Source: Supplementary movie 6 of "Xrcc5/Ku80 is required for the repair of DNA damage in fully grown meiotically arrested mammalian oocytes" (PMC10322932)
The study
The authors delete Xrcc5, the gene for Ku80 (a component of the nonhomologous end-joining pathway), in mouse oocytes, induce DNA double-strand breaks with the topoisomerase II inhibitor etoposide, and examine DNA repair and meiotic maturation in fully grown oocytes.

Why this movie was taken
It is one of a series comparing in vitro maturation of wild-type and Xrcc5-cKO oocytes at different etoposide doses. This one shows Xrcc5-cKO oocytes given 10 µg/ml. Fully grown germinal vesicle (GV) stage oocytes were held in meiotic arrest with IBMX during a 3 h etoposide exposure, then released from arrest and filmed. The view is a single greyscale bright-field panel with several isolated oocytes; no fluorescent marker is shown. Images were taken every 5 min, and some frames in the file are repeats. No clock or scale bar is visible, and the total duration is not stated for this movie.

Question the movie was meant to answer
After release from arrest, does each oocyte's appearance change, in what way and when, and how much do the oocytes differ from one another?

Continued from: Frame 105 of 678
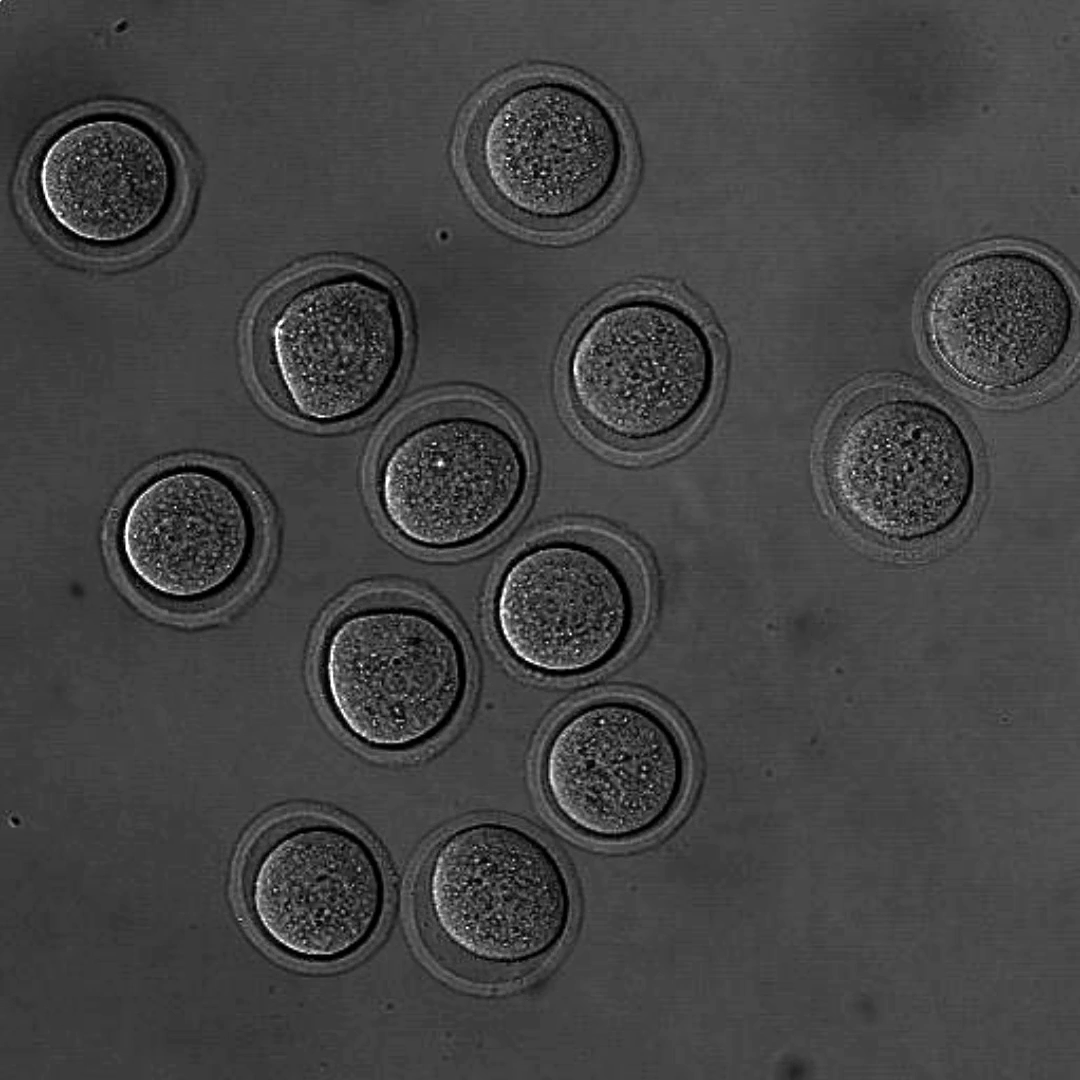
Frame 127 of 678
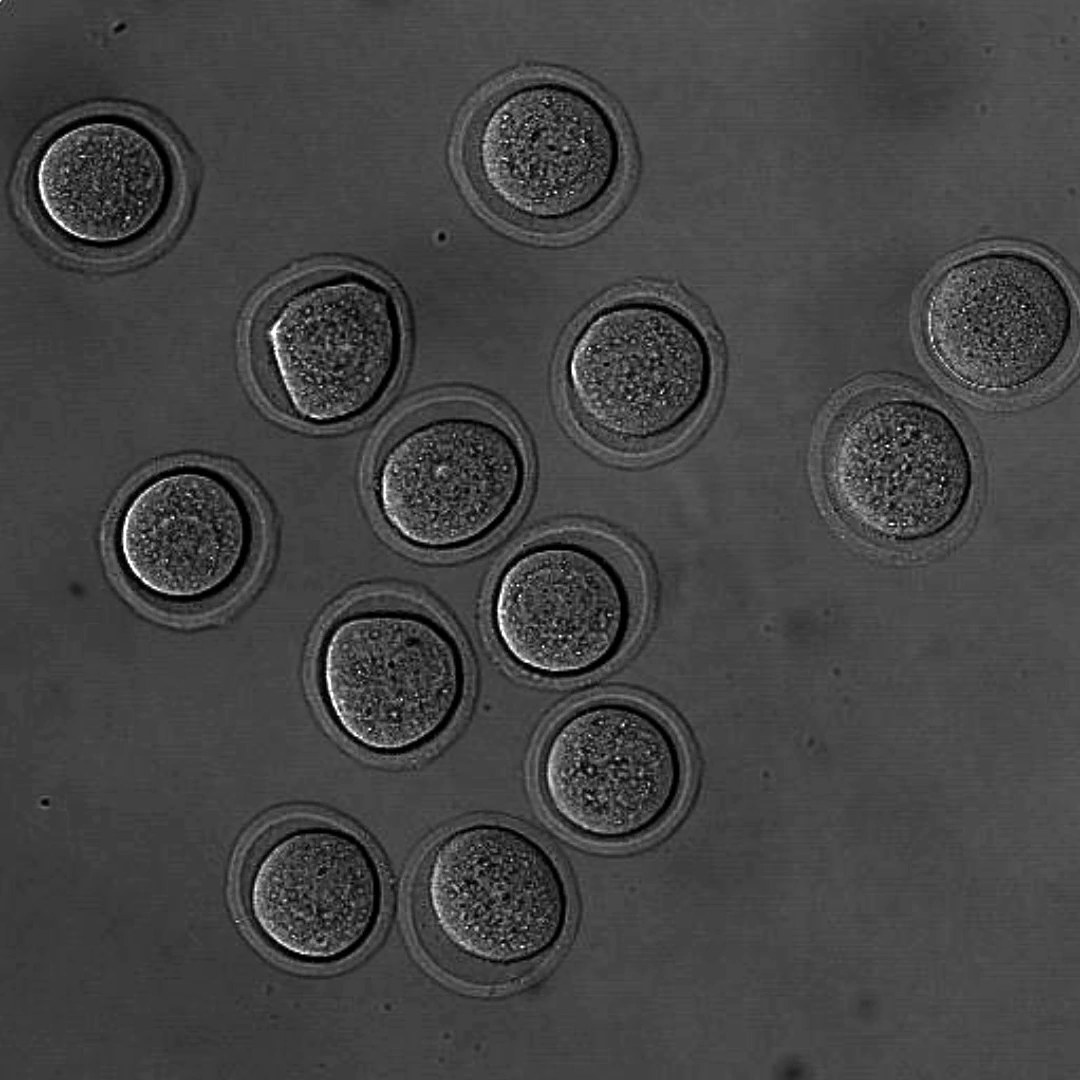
The oocytes are probably still in prometaphase of meiosis I. No nucleolus has returned in any of the thirteen, and none has pinched off a polar body. Their cytoplasm is not static: granules keep shuffling between images, consistent with ongoing actin- and microtubule-driven transport. Faint central granular rings still come and go, without showing a spindle or any clear migration to the cortex.

The clearest change is modest: the already flattened oocyte's side corner has sharpened, facing a wide gap under the zona. A cortical attachment to the zona or local tension could cause this, and nothing there looks like a budding polar body. The lower-central cell keeps its flat upper side, without progressing.

Filming has reached about 2.5 h, and even the first cells broke down their nuclei less than 2 h ago. Undamaged mouse oocytes need many hours more to divide, so the absence of polar bodies says nothing yet about a checkpoint or a delay.

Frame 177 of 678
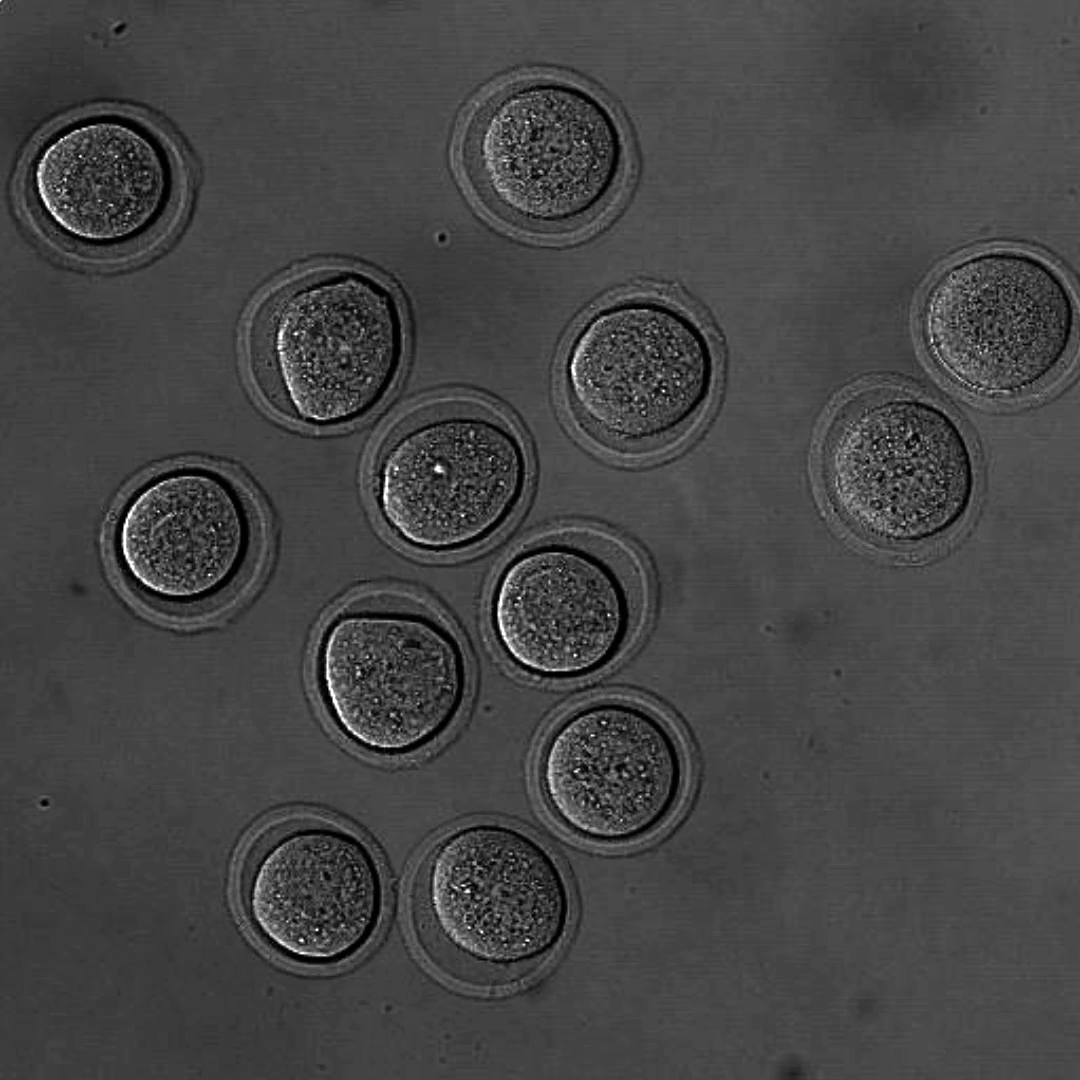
The oocytes are probably still in meiosis I: all thirteen lack a nucleolus, and none has formed a polar body or a cleavage furrow. The cortex of the flattened oocyte relaxed. Its sharp side corner withdrew within about 10 min, leaving a smoother, still flattened side. A reversible point like this fits local actomyosin tension, or an attachment to the zona that let go, and rules it out as an early polar body. The lower-central cell keeps its flat upper face.

In the central oocyte, a refractile spot brightens, dims and brightens again at nearly the same place. It could be a lipid droplet or organelle cluster passing through focus, and it is not evidence of chromosomes or a spindle.

This interval adds about an hour, bringing filming to 3.5 h and the time since nuclear breakdown to roughly 2–3 h. Spindle assembly is still expected at this stage, so the lack of division is normal and does not point to a delay.

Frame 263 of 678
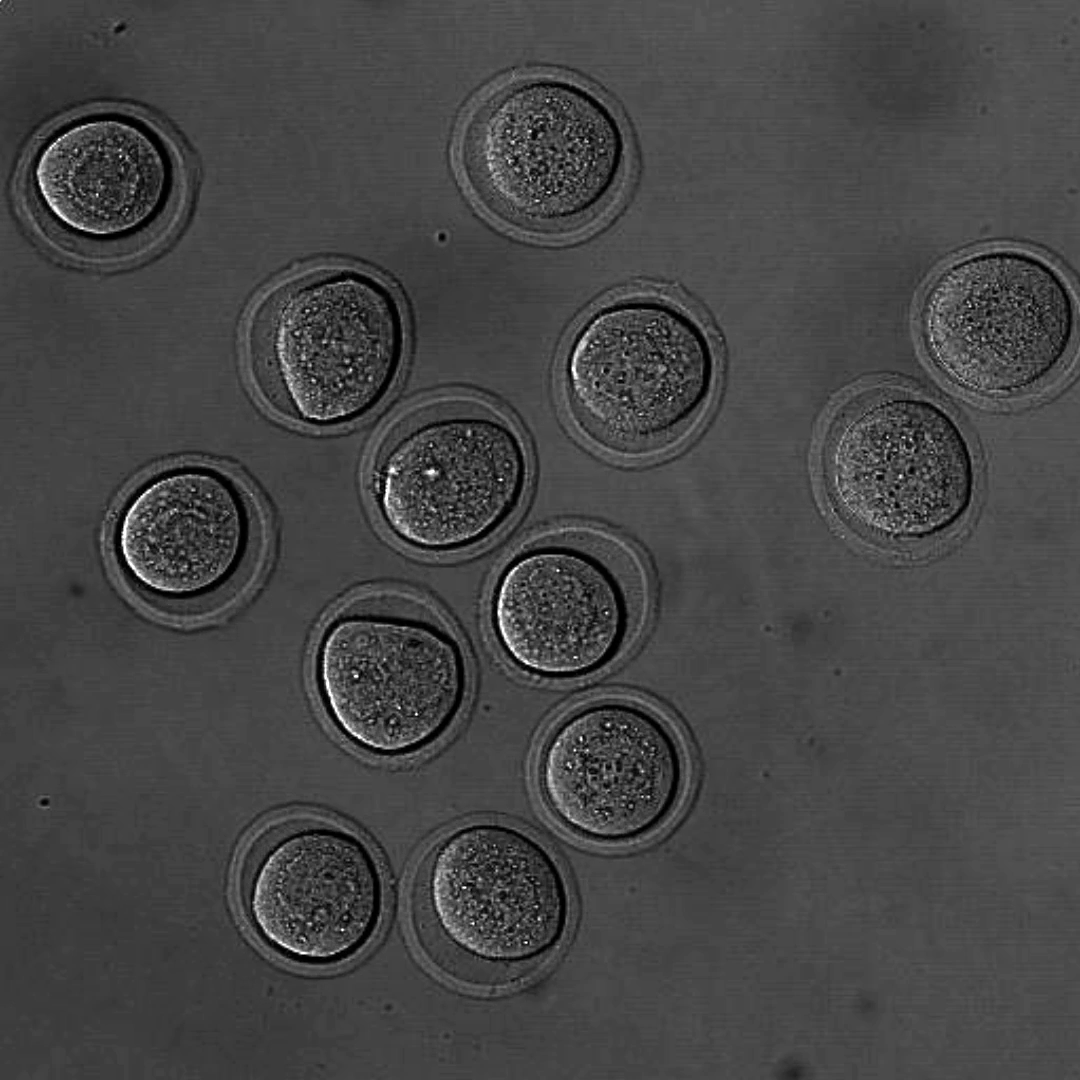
The oocytes are probably still in meiosis I, before anaphase: no nucleolus has returned, and none of the thirteen has formed a cleavage furrow or polar body. The two cells with flattened sides hold their outlines, so the cortex shows no sign of preparing to divide.

Granules are arranged in a clearer central ring in the upper-left oocyte late in the interval, and the left oocyte shows similar arcs. These could be mitochondria and endoplasmic reticulum around a spindle that remains central, but no spindle or migration is resolved. The central oocyte keeps its refractile spot and now has a second at its edge, with a smaller body just outside in the space under the zona. That pair may be a tiny fragment or debris, and it is far too small for a normal polar body.

This interval adds about 100 min. Filming has reached just over 5 h, and the cells broke down their nuclei about 3.5–4.5 h ago, so division is not yet due and no arrest can be inferred.

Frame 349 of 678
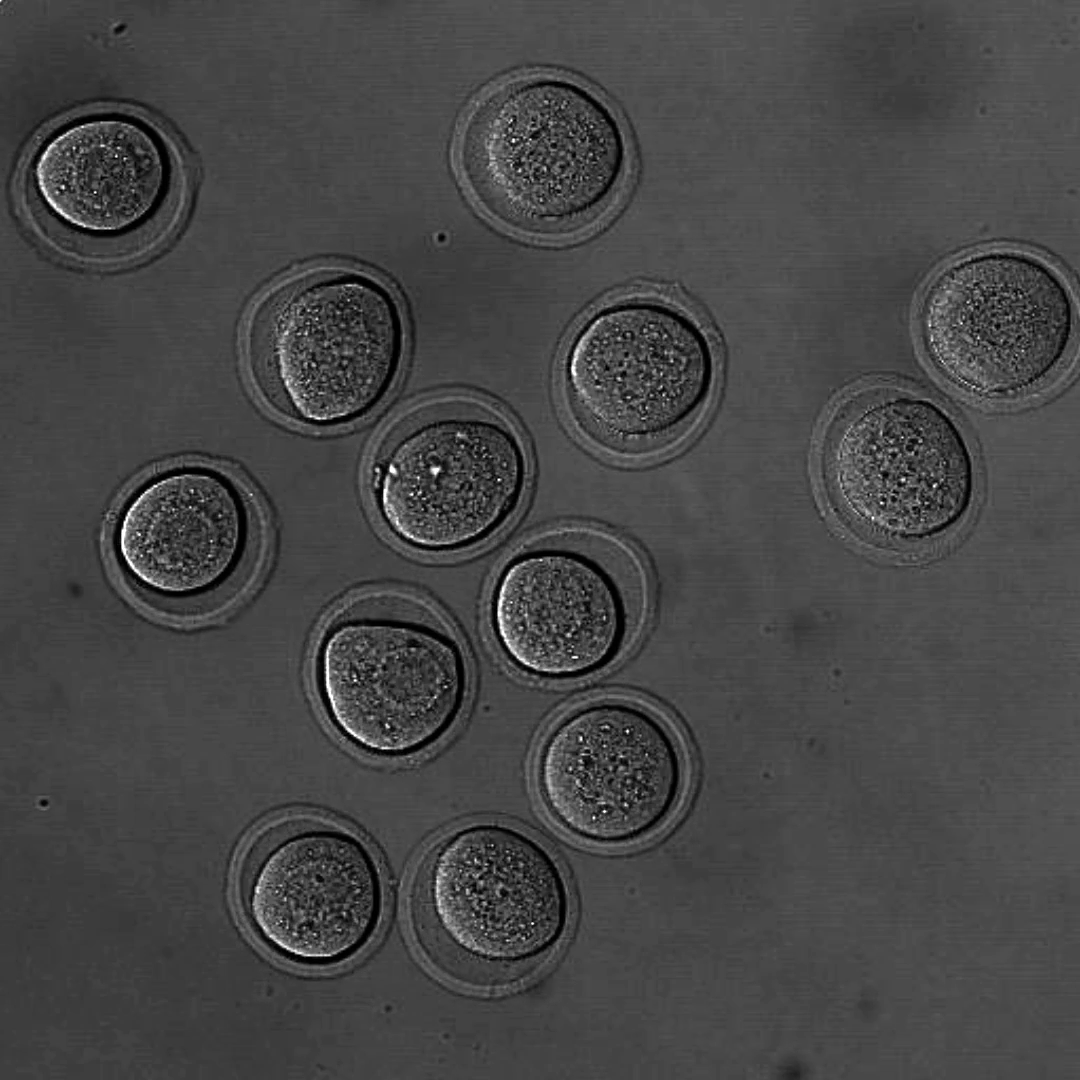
The oocytes probably remain in meiosis I without reaching anaphase: all thirteen still lack a nucleolus, and none has formed a furrow or polar body. Their flattened or rounded outlines hold, so the cortex is not contracting as it would to pinch off a polar body.

Granular rings come and go in the two left-hand oocytes without heading steadily toward the cortex. The lower-central oocyte now shows a granular arc toward one side, which could be organelles around an off-centre spindle, but similar texture appeared and faded earlier, so I would not call it migration.

This interval adds about 100 min, so the cells are roughly 5–6 h past nuclear breakdown, still short of normal anaphase. What matters is whether APC/C can switch on over the coming hours. In other mouse oocyte studies, DNA damage, including from etoposide, activates the spindle checkpoint and keeps securin from being destroyed (PMC4659839), without loss of stable kinetochore–microtubule attachments (PMC5665484). This movie cannot yet show whether that is happening here.

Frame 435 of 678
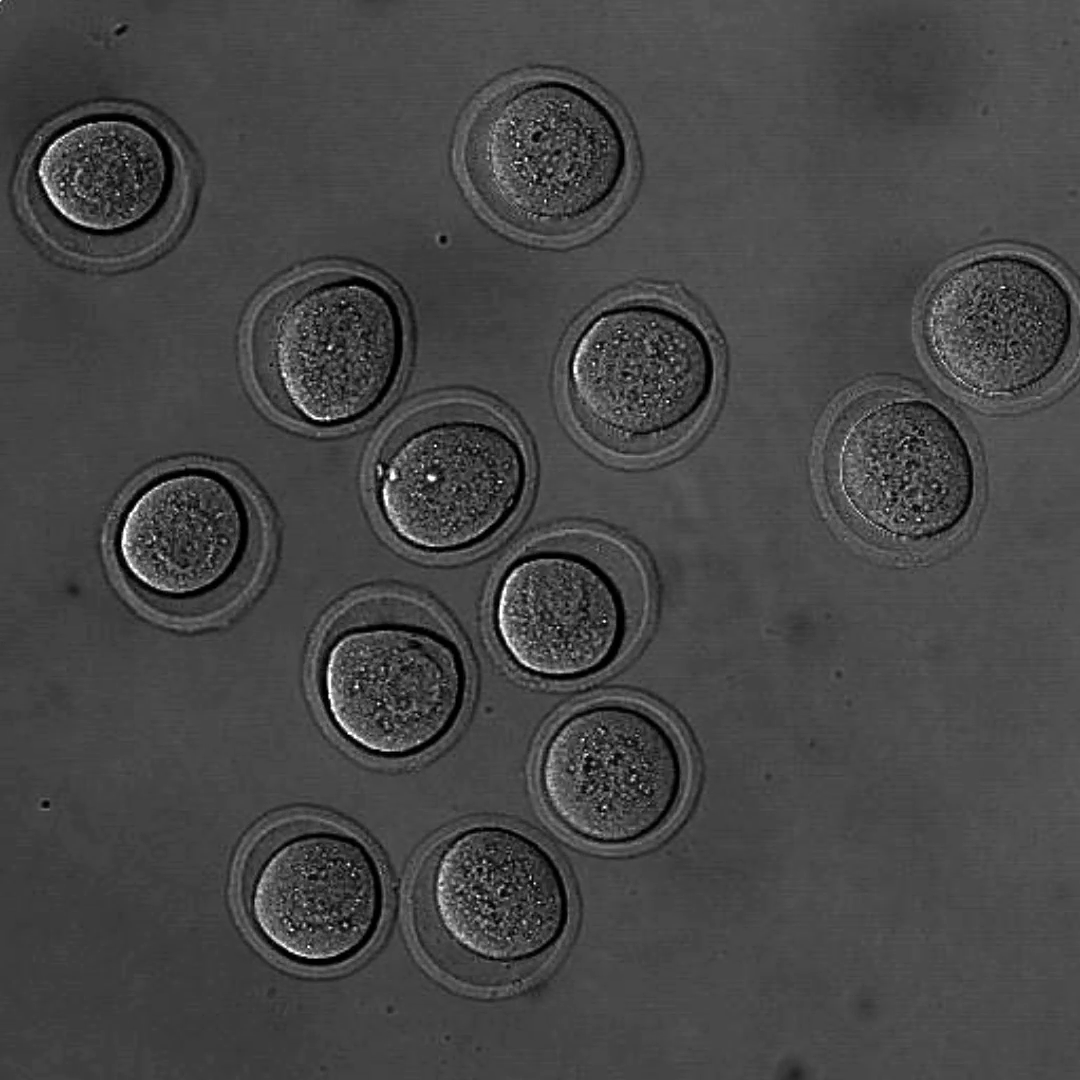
The oocytes are still in meiosis I before anaphase: all thirteen lack a nucleolus, and none has formed a furrow or polar body. They are not visibly dying. Their membranes stay smooth, their cytoplasm is evenly granular, and none has lysed or fragmented, so they look able to divide if APC/C is released.

The lower-central oocyte keeps its off-centre granular arc throughout. It could be organelles around an off-centre spindle, but it moves no closer to the cortex. This cell's upper corner and the flattened oocyte's side have softened slightly, a mild relaxation of cortical tension rather than a step toward cytokinesis.

Filming has reached 8.5 h, about 7–8 h since nuclear breakdown. Untreated wild-type oocytes filmed in the same study also have no polar bodies at this point, so the uniform lack of division is not yet a failure. A spindle checkpoint holding APC/C inactive would look the same as normal late meiosis I here.

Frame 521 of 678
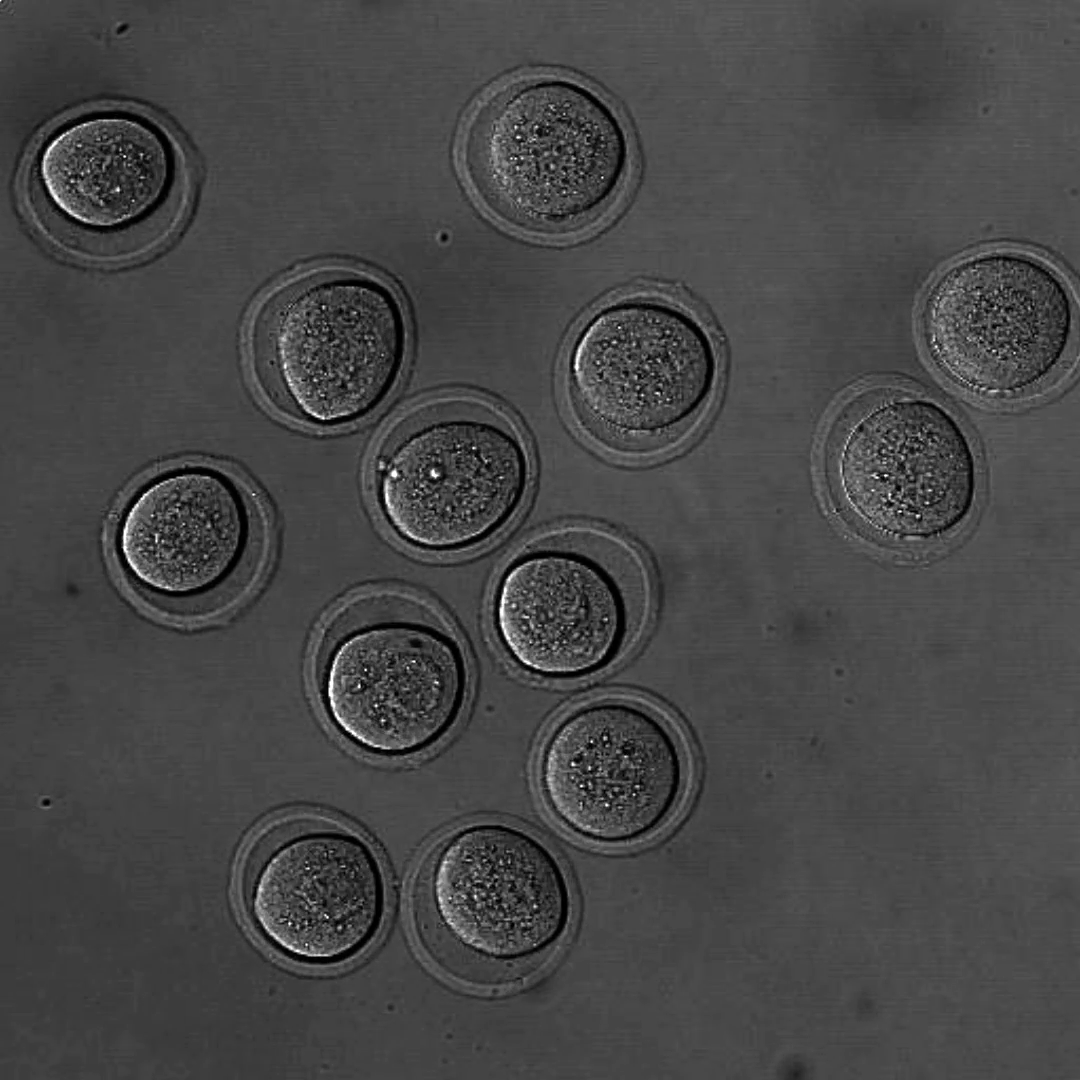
The oocytes remain in meiosis I as the normal time for division arrives: all thirteen lack a nucleolus, and none has formed a furrow or a polar body. They remain intact, and their granules keep rearranging, so the cytoplasm is probably still metabolically active. About 10 h of filming and 8.5–9.5 h since nuclear breakdown have passed. At this point only the first few untreated oocytes in the same study have divided, with most still to follow, so no cell here is clearly overdue. APC/C may still be inhibited by the spindle checkpoint, or simply not yet active; no molecule is visible here.

The lower-central oocyte's granular ring varies in clarity but stays well away from the cortex. If it surrounds a spindle, that spindle has not completed its migration. Faint granular rings also appear in undamaged oocytes, so they are not a sign of arrest. The central oocyte's refractile spots persist without growing into a polar body.

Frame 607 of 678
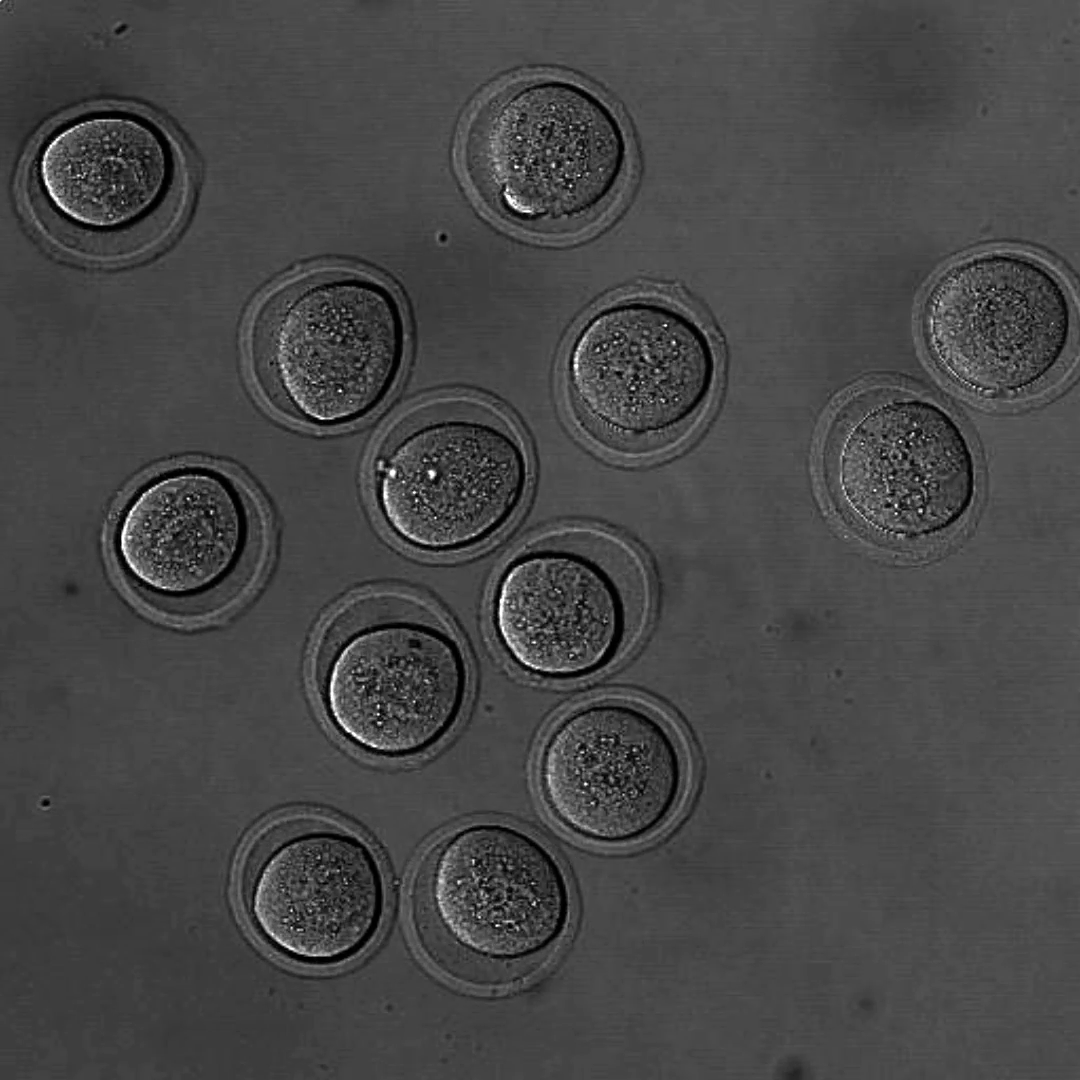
The top central oocyte is the first to break the group's uniform behaviour: its cortex is reorganising locally and is probably starting to form a polar body. A bright crescent appeared at one side of its edge by about frame 573 and within about 40 min became a small cap notched at its margins. If this is a true polar body, APC/C has been released in this cell and homologues have begun to separate. It began about 11 h into filming, some 10 h after this cell lost its nucleolus, which is close to normal timing rather than a late escape. However, the cap barely projects into the space under the zona, so a membrane bleb remains possible.

The other twelve remain intact, without a nucleolus, furrow or polar body. Filming has reached nearly 12 h. By now about seven of twelve untreated wild-type oocytes in the same study have polar bodies, so a delay or block of meiosis I in this group is becoming likely. The lower-central oocyte's granular ring has become less distinct, weakening its use as a sign of a stable spindle position.

